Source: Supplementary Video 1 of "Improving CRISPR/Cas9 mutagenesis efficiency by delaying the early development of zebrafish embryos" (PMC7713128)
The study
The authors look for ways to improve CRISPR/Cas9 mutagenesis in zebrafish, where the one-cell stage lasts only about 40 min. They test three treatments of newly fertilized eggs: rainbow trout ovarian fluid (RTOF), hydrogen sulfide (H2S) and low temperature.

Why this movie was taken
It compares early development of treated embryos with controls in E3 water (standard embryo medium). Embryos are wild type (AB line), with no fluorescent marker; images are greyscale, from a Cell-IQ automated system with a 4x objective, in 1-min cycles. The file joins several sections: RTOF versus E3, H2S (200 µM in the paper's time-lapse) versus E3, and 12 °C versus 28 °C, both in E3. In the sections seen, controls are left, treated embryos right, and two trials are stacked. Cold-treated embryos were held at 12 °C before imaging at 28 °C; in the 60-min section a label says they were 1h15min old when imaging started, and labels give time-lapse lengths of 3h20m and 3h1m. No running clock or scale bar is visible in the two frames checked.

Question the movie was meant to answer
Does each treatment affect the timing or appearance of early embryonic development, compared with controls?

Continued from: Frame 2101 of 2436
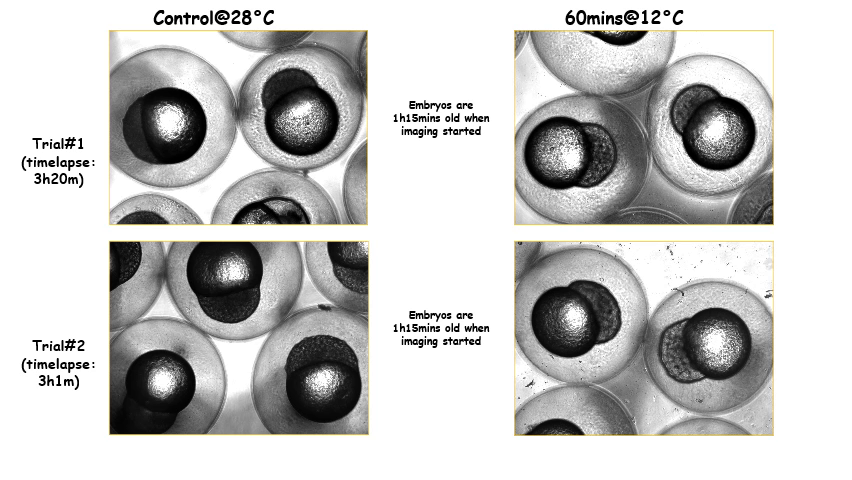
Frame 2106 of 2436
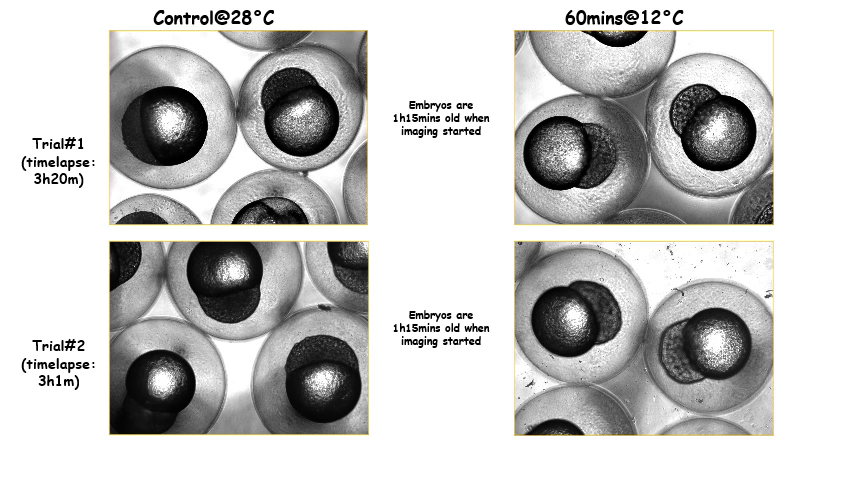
The embryos do not visibly change stage over the minute or so that passes here. The trial 1 control blastoderms look more finely pebbled, but the cold-held caps beside them and the empty perivitelline space sharpen at the same moment, so the focus has changed; synchronous mitotic rounding cannot be read from it. The sharper view does show how far cleavage has gone: control caps consist of very many fine cells, while the treated caps are built of visibly coarser ones, which fits embryos still several cycles behind.

The abnormal trial 1 control's lobe also looks darker, with a more ragged boundary against the yolk. The same focus change can explain that, so it is no evidence of sudden breakdown, but the clearer view still reveals no small blastomeres and the egg remains uncellularized as far as can be seen.

Trial 2 holds its stage in both groups. The roughly one-hour lag stands.

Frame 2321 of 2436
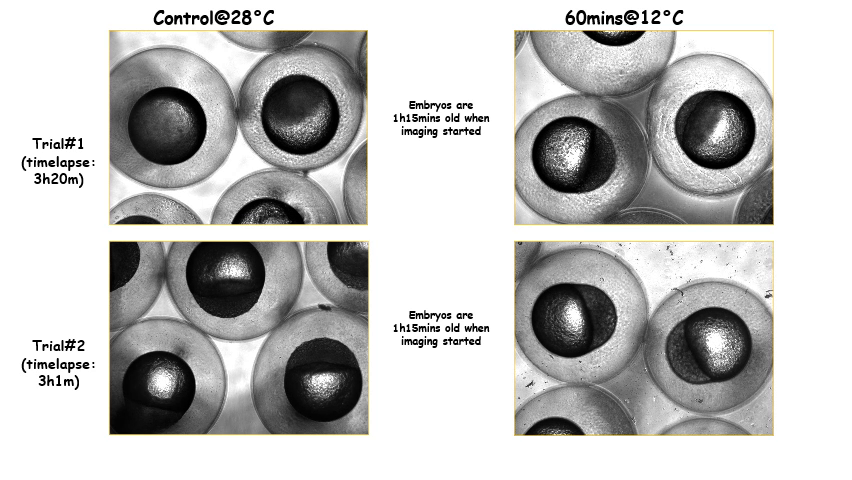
The blastoderms shift from dividing mounds to compact caps settling onto the yolk, first in the controls and then in the cold-held embryos. Control caps lose their pinch at the yolk junction and continue the yolk's curve, reaching roughly sphere stage. Cohesion and surface tension probably drive this, as in the 30-min section. Trial 1 controls finish as dark discs, one blastoderm sliding gradually across the yolk's face, so rolling, rather than epiboly, explains their fading cell-yolk boundary.

The cold-held embryos keep subdividing: coarse, pebbled cells become fine-grained, outlines smooth and the notches grow shallow. Their forms now match or slightly pass those of the controls at the start of this interval, about an hour earlier in trial 1 and just under 50 min earlier in trial 2 if each labelled time is evenly spread. The lag is therefore no larger than the hold, and even an hour of cold leaves adhesion and tissue mechanics working. A small catch-up is possible, but rolling blurs staging.

The abnormal control still forms no blastoderm, and its lobe sinks into a dark, irregular outline, consistent with a failed egg.

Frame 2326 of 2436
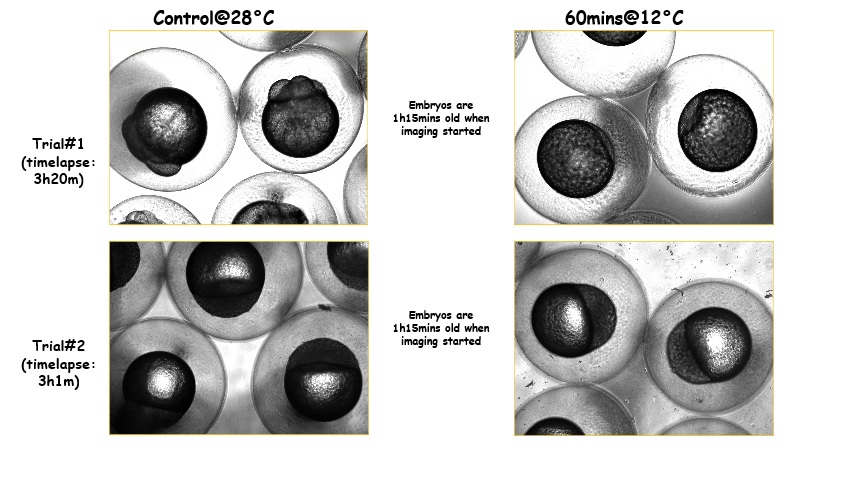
The trial 1 embryos have not reversed development. Their dark, compact blastoderms give way at once to controls with a few large blastomeres and cold-held eggs with no furrow, so this is a replay of the same embryos at 1h15min.

The reset sets both ends of the process side by side. The controls began as about 8-cell embryos, while the cold-held eggs still had yolk granules spread throughout and only a faint crescent of cytoplasm in one or both. Their later cohesive blastoderms confirm that streaming and cleavage were paused, not destroyed. The partly visible abnormal control shows a shallow notch, but this lies where its single lobe meets the yolk, so it is probably the ordinary cap-yolk boundary rather than a cleavage furrow; whether the egg was fertilized stays open.

Trial 2 shows no visible change, and its treated caps remain pinched while the controls are rounder. Because trial 1 restarts first despite its longer label, the trials do not share a playback rate if both labels are right, so times must be worked out separately for each.

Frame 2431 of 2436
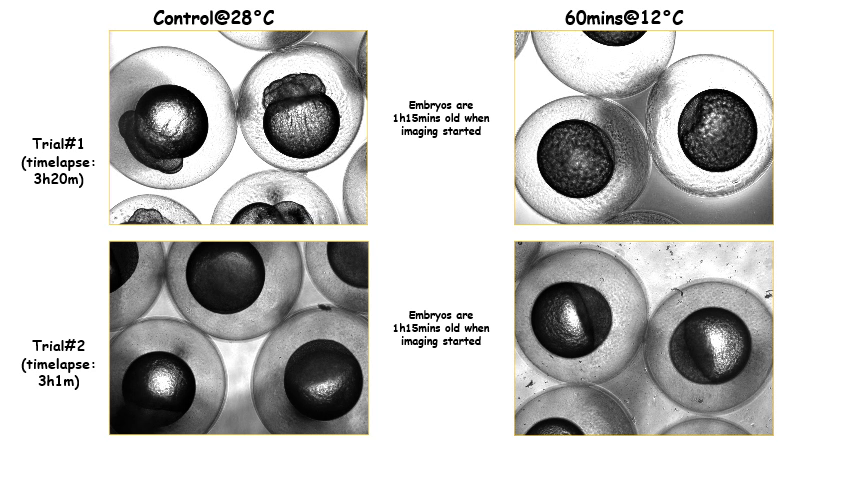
The cold-held trial 2 embryos complete the same rounding as their controls: the pinch where blastoderm meets yolk disappears and the cap follows the yolk's curve, suggesting oblong to sphere stage. Cohesion and tissue tension thus recover after an hour at 12 °C. They now resemble their controls at the start of this interval, but such gradual rounding cannot date the lag. Two controls become nearly uniform dark discs as the blastoderm crosses the yolk face, probably by rolling; epiboly is not shown.

In the trial 1 replay, one control's large blastomeres become smaller, overlapping rows, probably through one or two cleavages in about half an hour. Yolk streaks sharpen meanwhile, so cytoplasm probably keeps flowing to the cap. The cold-held trial 1 eggs look granular and unfurrowed throughout only because their panel now holds a single still image. It says nothing about how long rewarmed eggs wait: in the first showing of this same span they raised clear caps within about 10 min, and one had begun to cleave by the end.

The partly visible abnormal control's notch deepens where its lobe meets the yolk, but no division of that lobe can be seen.

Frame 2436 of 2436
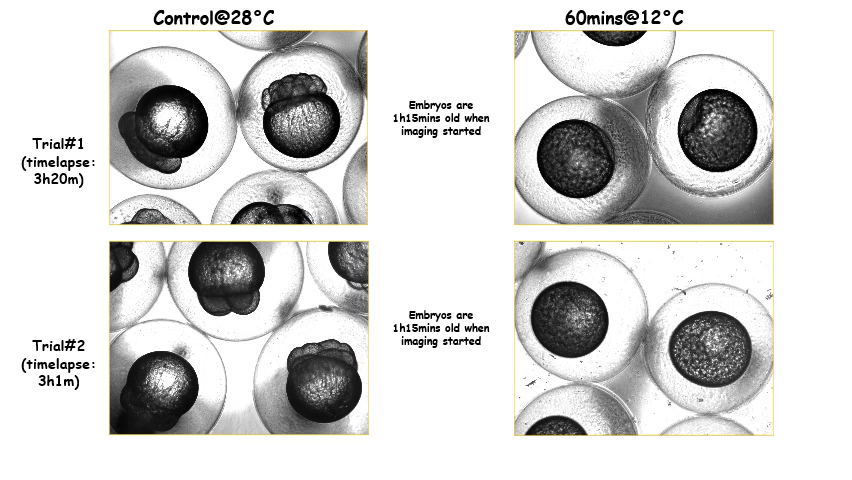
The trial 2 embryos have not reversed development: their compact blastoderms give way abruptly to the starting embryos, so this is a replay. The controls again carry a few large, rounded blastomeres, about 8-cell stage with two overlapping rows in one. The cold-held eggs are uncleaved, with yolk granules spread throughout and no clear cap. Their chorions are already about as wide as at the end, so perivitelline swelling was essentially finished while the cell cycle was held back.

In the trial 1 replay, one control's blastomeres bulge from a flatter outline into distinct lobes within a few minutes, too fast for a full cycle; cortical tension rounding cells around division is likely, with a slight tilt of the embryo contributing. The cold-held trial 1 panel is still a fixed image, so it cannot be compared with its moving controls.

Trial 2's later restart confirms that the trials play at different rates. The interval to the cold-held embryos' 8- to 16-cell stage becomes roughly 70 min in trial 1 and 55 min in trial 2, close to the one-hour hold and consistent with a reversible pause.

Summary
A zebrafish egg is one cell on a large yolk. Activation lifts the chorion, cytoplasm streams to the animal pole, and furrows then divide this cap but not the yolk, so blastomeres shrink, adhere and form a rounded blastoderm. No clock is shown, and trials play at different rates, so times come from each trial's own label.

In RTOF (frames 1–341), first cleavages kept pace with E3, but older embryos became loose clusters; trial 1 is simply replayed from frame 196. H2S embryos, labelled 20 min post-fertilization, mostly matched controls up to about oblong-to-sphere stage over 3h36m–3h46m (346–871), although one clear first furrow came several minutes late. Eggs cold-held for 30 min (labelled 40 min old) were uncleaved while controls were at or near first cleavage. At 28 °C most furrowed about 20–30 min into imaging and formed blastoderms about half an hour late (876–1606). Eggs held for 60 min (labelled 1h15min old) were uncleaved beside about 8-cell controls. The first furrow came about 26–28 min into imaging in one egg of each trial, and all later formed compact caps (1621–2431). The ending is a replay, with the cold-held trial 1 panel frozen (2326 onward).

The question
The movie answers partly. Cold is clearest: it delays cleavage by roughly the hold, reversibly, and blastoderm form ends normal (876–1606; 1621–2431). H2S shows no lasting effect on timing or form (346–871); a delay of a few minutes at first cleavage is possible. One treated embryo failed, but so did a partly visible 28 °C control (2101), so H2S cannot be blamed. RTOF does not visibly delay early cleavage, but later blastomeres look loose (191, 341), so an effect on form is likely. RTOF's two "trials" almost certainly show the same embryos at successive ages (1, 191), so there is no real replicate. Few embryos, rolling, focus jumps (1866, 2106), missing clocks and no view of later development limit all three comparisons. Editing is not shown.

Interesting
First, RTOF blastomeres keep dividing but stay round and separate, while E3 cells lobe and smooth again with successive divisions. This could mean weakened cadherin adhesion or osmotic stress; trout ovarian fluid is about 290 mOsm/L in other work [PMC8430650]. I am fairly confident of the form, but not of the cause. Replicate clutches, E-cadherin staining, an isosmotic salt control and washout into E3 would test it.

Second, cold-held eggs have fully lifted chorions but almost no blastodisc (1621, 2436), so activation and swelling are separable from streaming and cleavage. I am confident of the mismatch, but swelling may have finished before cooling. Imaging through the hold, with Cdk1 and microtubule reporters, would show what stops and which part restarts first.

Third, the first cycle seems to count only warm minutes. After the 60-min hold, the first furrow came at about 41–43 min of total time at 28 °C in one egg of each trial; after the 30-min hold, most came at about 30–40 min. Time at 12 °C therefore adds little, though the lower values allow some progress in the cold. My confidence is moderate, because playback was assumed even and end-on furrows are hidden. Plotting furrow time against hold length and temperature would test it: a slope near one means a full stop.

